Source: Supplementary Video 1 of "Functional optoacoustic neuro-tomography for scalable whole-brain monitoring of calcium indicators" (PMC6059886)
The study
The authors build a volumetric optoacoustic (photoacoustic) imaging system. Pulsed laser light is absorbed by tissue, which emits ultrasound; a spherical detector array records it and a 3D image is computed. They apply it to zebrafish larvae and isolated adult brains.

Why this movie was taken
It tests the system on unrestrained animals. It shows 6-day-old wild-type zebrafish larvae, swimming freely, imaged with the high-resolution version of the system (FONT3) at 750 nm. There is no calcium indicator here, and no drug is mentioned for this movie; brighter orange-yellow means stronger optoacoustic signal (light absorption), not calcium. One panel: a 3D rendering inside a wireframe box, with a clock in seconds at lower left. Acquired at 100 volumes per second. The video skips between selected time points using crossfades, so fades and overlapping images may come from editing and playback is not continuous real time. Box size and scale are not stated; whether one or more larvae are shown is unsure.

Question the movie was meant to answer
What can be seen of a freely moving larva in 3D at this imaging rate, and how do its position and shape change over time?

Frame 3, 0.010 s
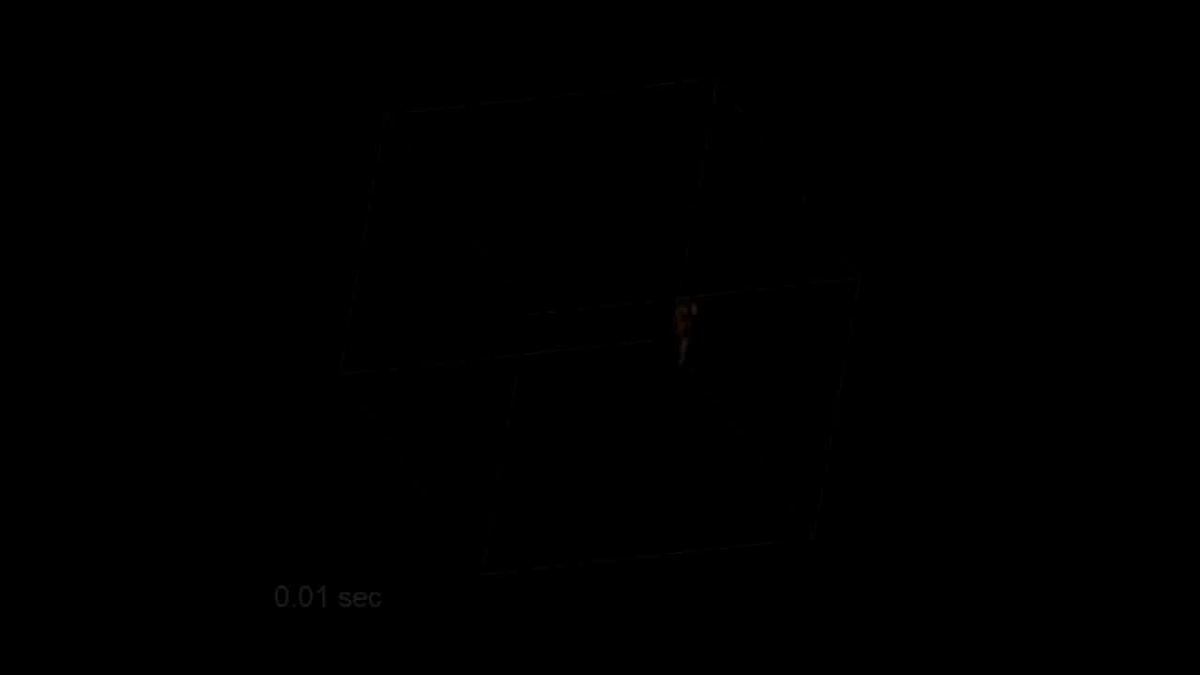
The system is a freely swimming 6-day-old wild-type zebrafish larva, seen through its own pigment. At 750 nm the main absorber is probably melanin, packed in the retinal pigment epithelium of the eyes and in skin melanophores over the head, yolk region and trunk. Haemoglobin absorbs more weakly here, and unpigmented muscle and brain should contribute little, so the signal maps pigmented anatomy rather than neural activity.

At this age larvae are known to swim in short bouts separated by rests. Hindbrain reticulospinal neurons drive spinal circuits that contract the trunk muscle alternately on left and right, bending the tail tens of times per second, while the inflated swim bladder helps hold depth. Volumes taken every 10 ms should follow the body's path and turns, but would sample the fastest tail beats only coarsely.

At 0.01 s one compact, elongated absorber is visible, broad at one end and tapering at the other, with a separate spot beside the broad end. This fits a larva with its head at the broad end, the spot perhaps one eye, and pigmented trunk behind. The body looks roughly straight, but a thin, poorly pigmented tail could go undetected. The dimness is probably an editing fade-in, and a single volume cannot show whether the larva is resting or swimming.

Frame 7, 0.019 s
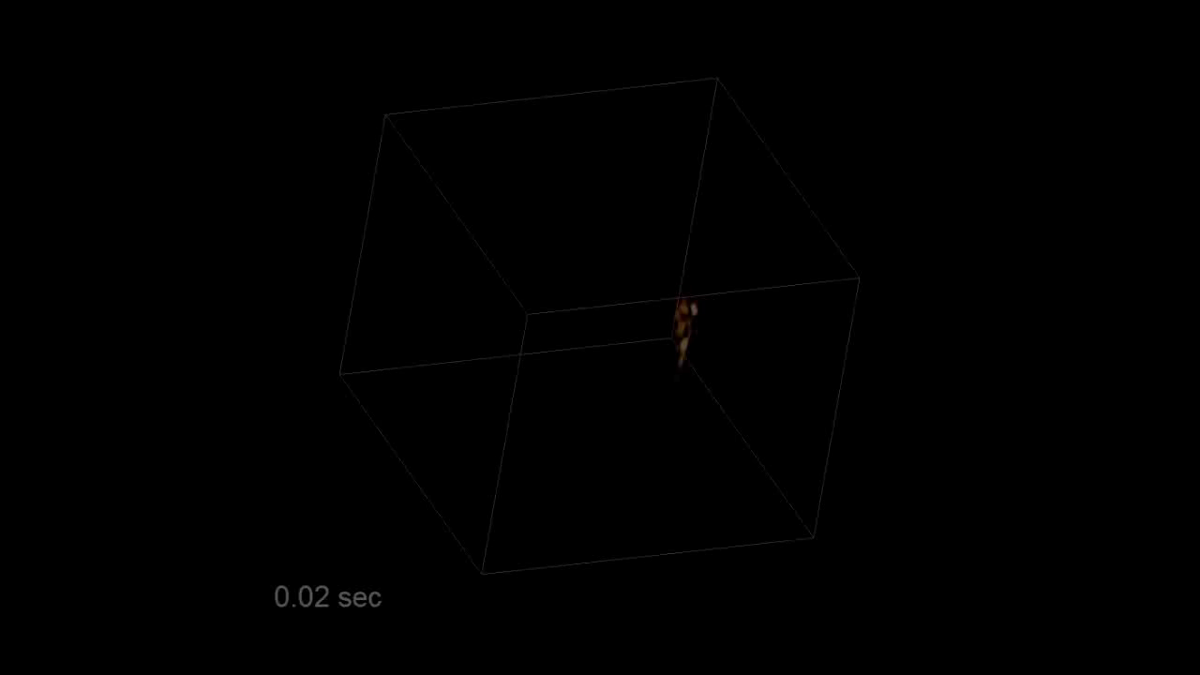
The larva holds its place and posture over this roughly 10 ms step: the broad presumed head, the spot beside it and the tapering trunk keep the same positions and orientation. This fits a rest between bouts, but does not prove one. In other work, larvae at this age beat the tail at roughly 20 to 40 Hz during routine swimming, so 10 ms covers a good part of a beat and a strong bend should start to show. A slow glide of a tenth of a millimetre or so could still be missed.

The stronger signal is the editing fade-in, since the box and clock brighten too, so it does not report any pigment change. The body now resolves into separate absorbing patches, probably melanin clusters in the eye and in melanophores over the head and trunk. A faint extension beyond the bright trunk is probably sparsely pigmented tail, which supports the earlier caution that most of the tail may go undetected.

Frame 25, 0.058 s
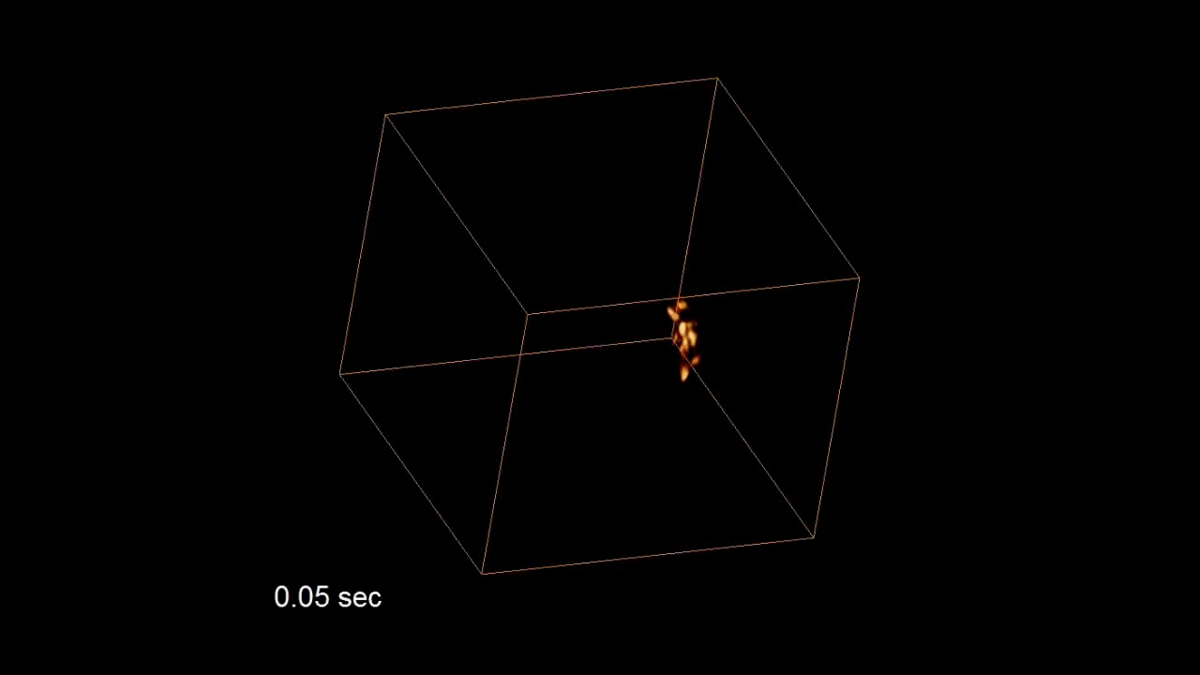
The larva appears to leave its rest and start a bending movement. Its pose holds through the 0.03 s volume, with the faint presumed tail trailing nearly straight. By 0.04 s the body is bowed, with head and tail swung to the same side and the mid-trunk curving the other way. By 0.05 s the head end has swung further, the trunk patches have rearranged, and the faint tail is no longer traceable.

The body stays in nearly the same place, so this is mostly bending and reorientation, with little forward travel yet. One-sided trunk muscle contraction, driven by spinal motor neurons under hindbrain command, is the probable cause. In other work, both routine turns and Mauthner-triggered escapes open with such a bend; escape bends peak within roughly 10 ms, so this pace fits a vigorous turn or an escape, but no stimulus is known. Body roll could also shift the patches. The brightening is partly the ongoing fade-in, not new pigment.

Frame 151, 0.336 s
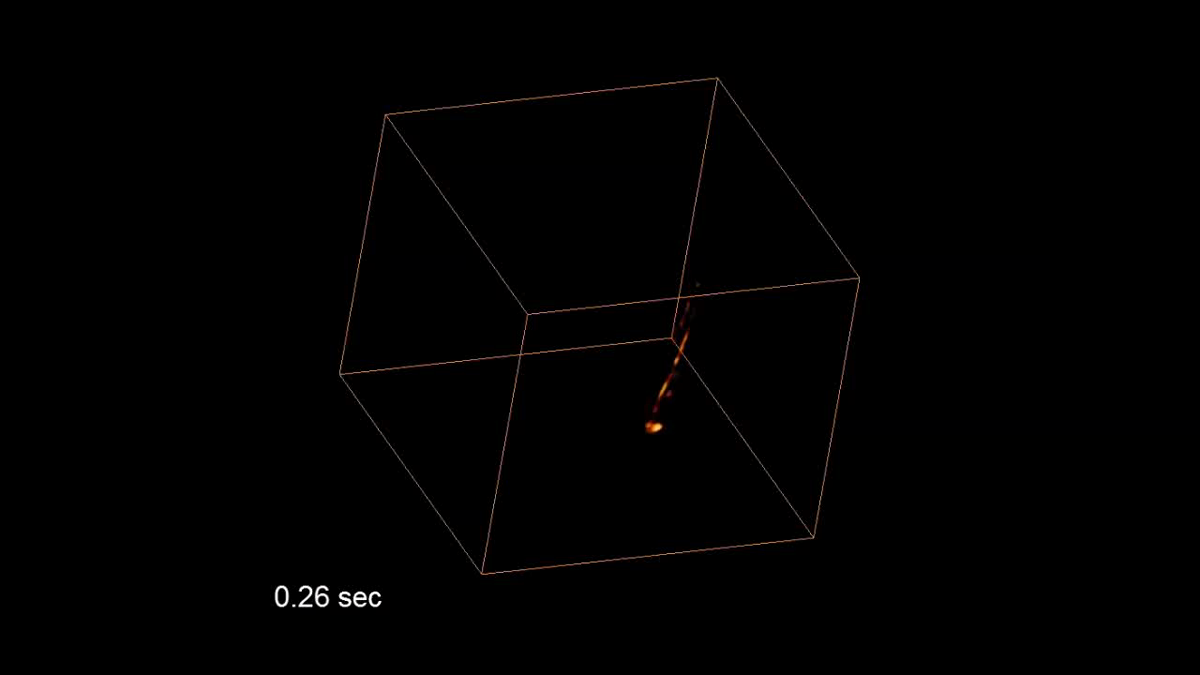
The larva completes a fast turn that leaves it facing nearly the opposite way in this view, then straightens and coasts to a stop. From 0.06 to 0.08 s the trunk is a C that gradually opens, with head and tail curved to the same side; by 0.10 s it is straight, and from about 0.13 s it barely moves. The paired bright spots, probably the melanin-rich eyes, now lie at the end where the faint tail trailed before the bend, so the head has swung through something like 180 degrees within about 50 ms. The body looked short beforehand, probably pointing partly along the line of sight, so the true angle may be smaller.

Strong one-sided trunk contraction is the probable cause, with relaxation and some contraction of the opposite side unbending the body and water drag stopping it. Startle C-bends in other work also turn larvae by roughly 180 degrees (PMC3281131), but no stimulus is described and no fast swimming follows, so an escape is only a guess.

The beaded line behind the eyes is probably a melanophore stripe, making the tail more traceable than I suggested earlier. From 0.10 to 0.26 s the trunk and tail signal falls to about a fifth while the eye spots and box do not fade with it. Melanosome movement takes minutes, so slow roll or pitch is likelier, though I cannot exclude an acquisition effect.

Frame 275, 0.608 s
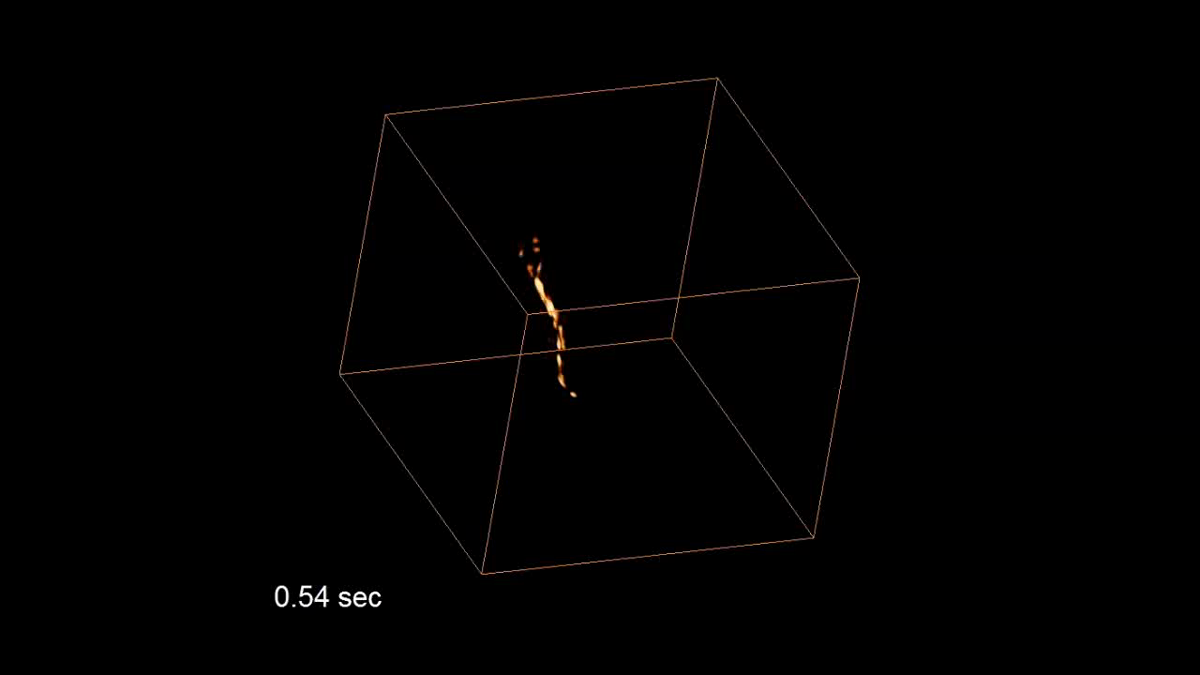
The larva ends a rest of about 0.17 s with a second strong turn. It lies straight at 0.29 s; by 0.31 s the rear trunk has drawn up while the head spots stay in place, and by 0.33 s the body is two nearly parallel strands, either head and tail folded together or foreshortened melanophore stripes. At 0.36 s it is a tight arch, and by 0.38 s it lies straight on a very different axis. Strong one-sided contraction followed by unbending would produce this reorientation within about 80 ms. The depth of the bend suits an escape-like C-start or a large routine turn, but 750 nm absorption cannot tell which neurons drove it.

The move to another place is an edit, not swimming, and could show another larva. There, the end with forked pigment, probably the head, holds still while the opposite end beats from side to side: the tail hooks to one side at 0.49 and 0.52 s, lies to the other at 0.50 and 0.53 s, and is in between at 0.51 and 0.54 s. The pose therefore repeats every 30 ms, about 33 beats per second, as expected if left and right caudal muscle contract in turn. The patchier stripe in some volumes comes and goes within 10 ms, so it probably reflects body orientation rather than pigment.

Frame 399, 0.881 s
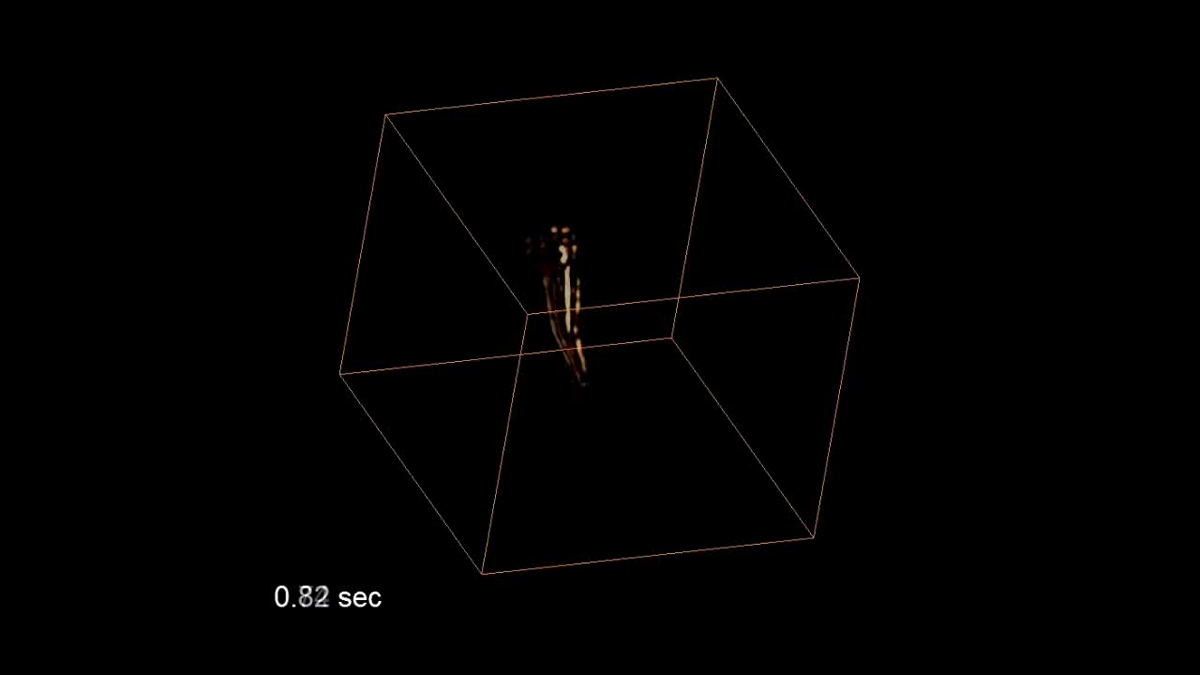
The larva keeps beating its tail rhythmically while its head stays nearly still. The tail hooks to one side at 0.55, 0.58, 0.61, 0.64 and 0.67 s, lies to the other side one volume later each time, and passes through an intermediate pose in the third. This gives a 30 ms cycle, about 33 Hz, with the tail swinging through roughly a tenth of the visible body length. Alternating contraction of left and right caudal muscle is the probable cause. Three volumes per cycle is coarse, so a beat near 67 Hz could look the same.

In other work, larvae of this age beat at about 24 Hz on average, and in slow forward swims the bending is confined to the caudal tail (PMC3679480), which fits this pattern. Such bouts normally carry the larva forward, yet here the head drifts by only a few percent of the visible length over some six beats. Contact with a surface, or pectoral fins braking, could cancel the thrust; neither is visible.

At 0.68 and 0.71 s, in the same phase of the beat, the pigment line separates into two strands, probably melanophore stripes exposed as the body rolls slightly with each stroke. This makes stripes a stronger alternative to the folded body I considered at 0.33 s. Mid-trunk signal vanishes for single volumes at 0.69 and 0.72 s, too briefly for pigment change. The extra strands and second head by 0.82 s come from a crossfade and cannot establish a second larva.

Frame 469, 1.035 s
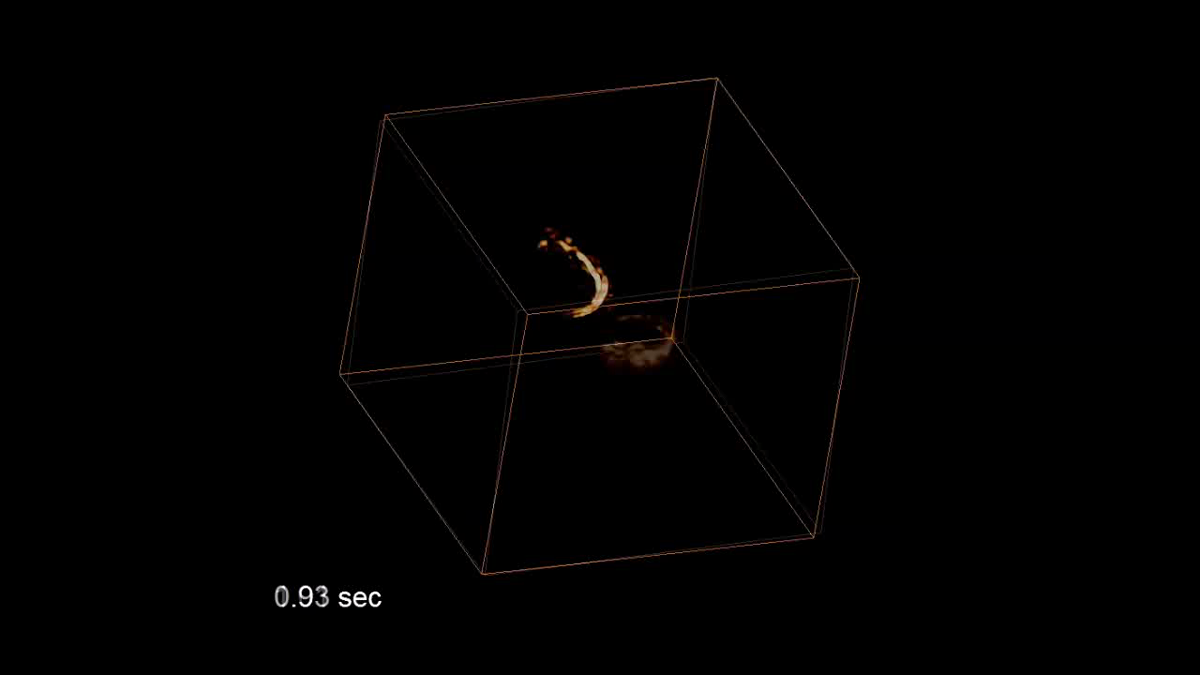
The larva goes on beating its tail with a steady head, speeds up, and then throws its whole body into a C. Its tail lies to one side at 0.83, 0.86 and 0.89 s and to the other in between, the same 30 ms cycle as before. From 0.89 to 0.92 s it switches side in every 10 ms volume and more of the trunk bows with each stroke, as if spinal drive were rising. By 0.93 s head, trunk and tail have together formed a deep C, toward the side opposite to the tail deflection at 0.92 s.

The C therefore appears within one volume and includes the head at once, rather than spreading slowly from the tail. In other work, Mauthner escapes bend the whole trunk almost at once, so an escape-like start or a very vigorous turn is plausible, although no stimulus is described and 10 ms steps cannot resolve the order of bending. Contraction of most of the trunk muscle on the inside of the curve is the probable cause.

The two pigment lines curve together, supporting their reading as melanophore stripes of one body. The faint body arriving by crossfade belongs to another clip; it changes from nearly straight to ring-like in one volume.

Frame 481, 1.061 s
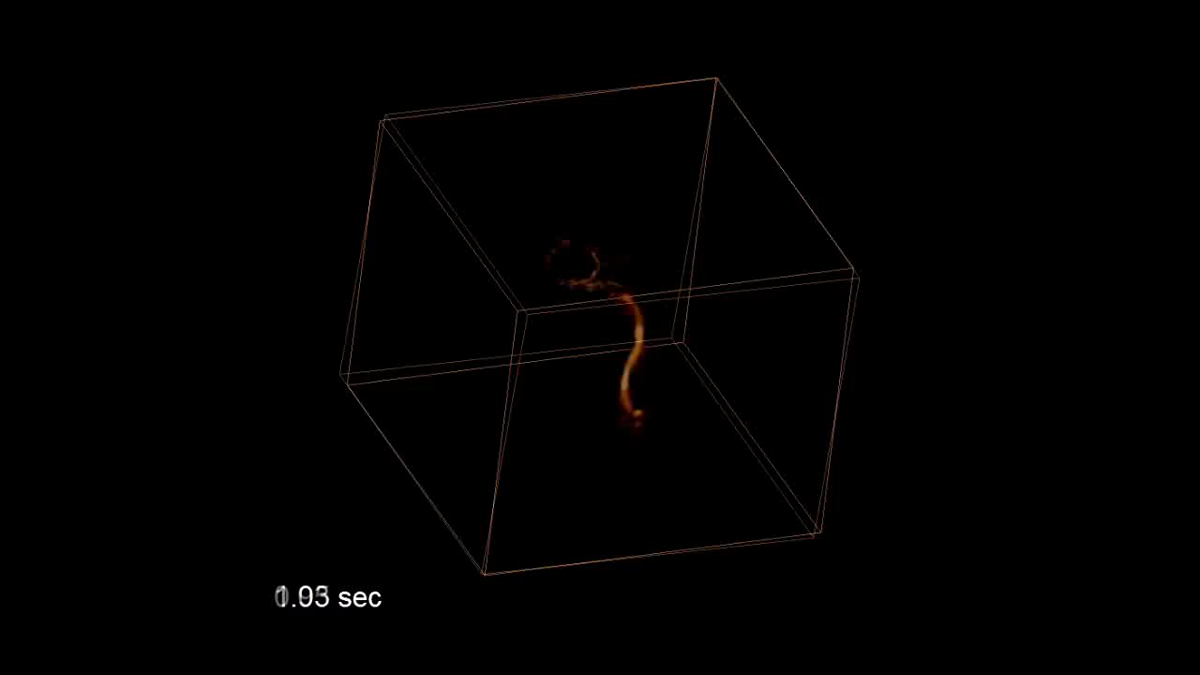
The larva changes its deep bend completely within 10 ms: at 0.93 s the trunk is a C open to one side, and by 0.94 s the C opens to the other. If the head stayed where it was, the trunk reversed its curvature, so muscle on the formerly outer side must have shortened while the first side relaxed. If the larger bright patches at the far end are the head, the body instead kept curling the same way and spun round. The two ends cannot be told apart here, so I cannot choose. In other work, crossed inhibitory interneurons in the spinal cord stop both sides contracting together, as a reversal would need. By about 0.95 s the pigment forms a fainter, nearly closed loop, suggesting a tight curl, but this clip is fading out. Either reading is vigorous enough for an escape-like manoeuvre.

The incoming larva is a separate sequence and makes a fast turn of its own. Its nearly straight body became a tight ring in one volume, opens into a hook 10 ms later, and is a long S by 1.03 s. Strong one-sided contraction followed by contraction on the opposite side would give this bend and counterbend. An S requires opposite sides to bend at different trunk levels, as in a swimming wave travelling along the body, though its direction cannot be read here.

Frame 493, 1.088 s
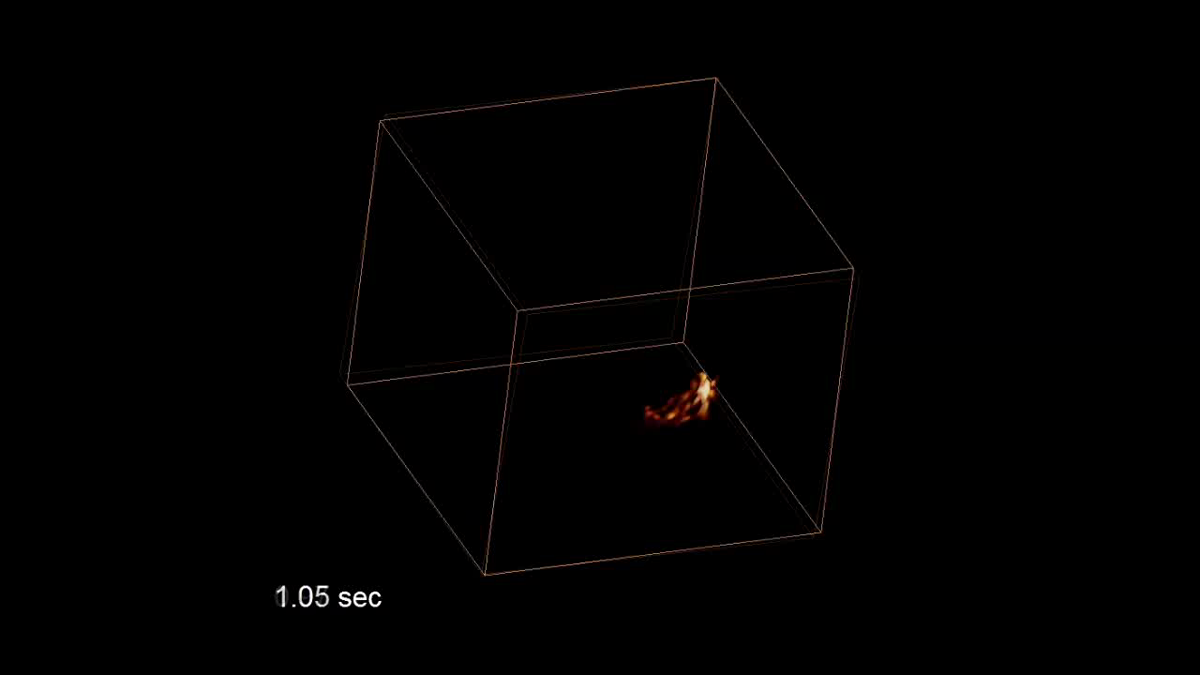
The larva probably swims or turns vigorously, remaking its visible shape with every 10 ms volume. The S-shaped trunk at 1.03 s collapses by 1.04 s into a short, bent piece near the S's lower end, and by 1.05 s it is a broad sheaf of bright strands farther along. Rapid one-sided trunk contraction, perhaps with pitch or roll, could fold and foreshorten the body like this. In other work, escapes and fast-swimming larvae reach such rates, but with no scale, no known stimulus and only three poses, I cannot measure speed or name the behaviour.

The spread strands are probably melanophore stripes and head pigment seen from a new angle or closer to the detector's most sensitive zone. Part of the brightening is the finishing crossfade; melanin could not be made or moved that fast. Reconstruction artefacts from rapid motion could also split the signal. The clock now reads clearly, supporting these as consecutive volumes despite my earlier doubt.

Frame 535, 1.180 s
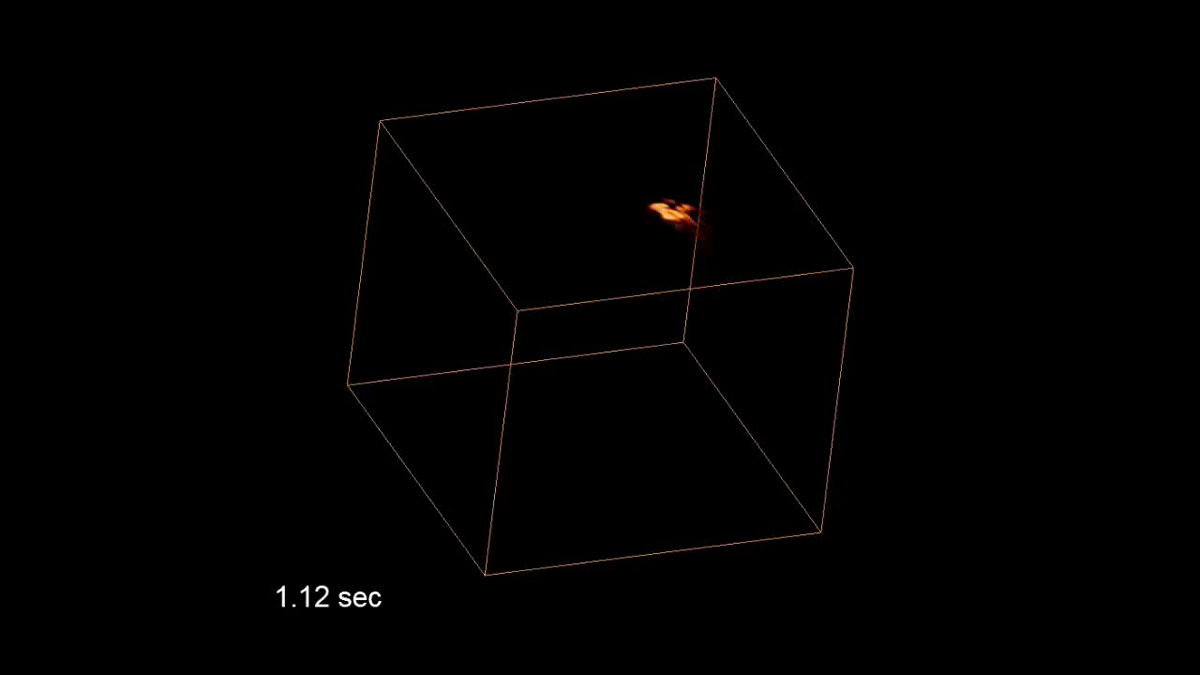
The larva now swims forward in a fast burst, unlike the earlier turns made largely in place. The bright, presumed head leads and the trailing trunk keeps changing angle and curvature: at 1.06 s the tail lies well to one side, by 1.07 s the head points along a new axis, at 1.08 s a long tail trails, and by 1.09 s the body is nearly straight. Alternating trunk contractions probably push the body forward and swing the head, but volumes 10 ms apart cannot resolve the beat. The head covers roughly one and a half to two visible body lengths in 70 ms, unevenly, and by 1.12 s it has veered toward another side.

At 1.09 s the bright head trails three thin strands, which strengthens the melanophore-stripe reading. The near-disappearance at 1.11 s and return at 1.12 s is too quick for melanin to change; motion, weak illumination or orientation probably reduced detection.

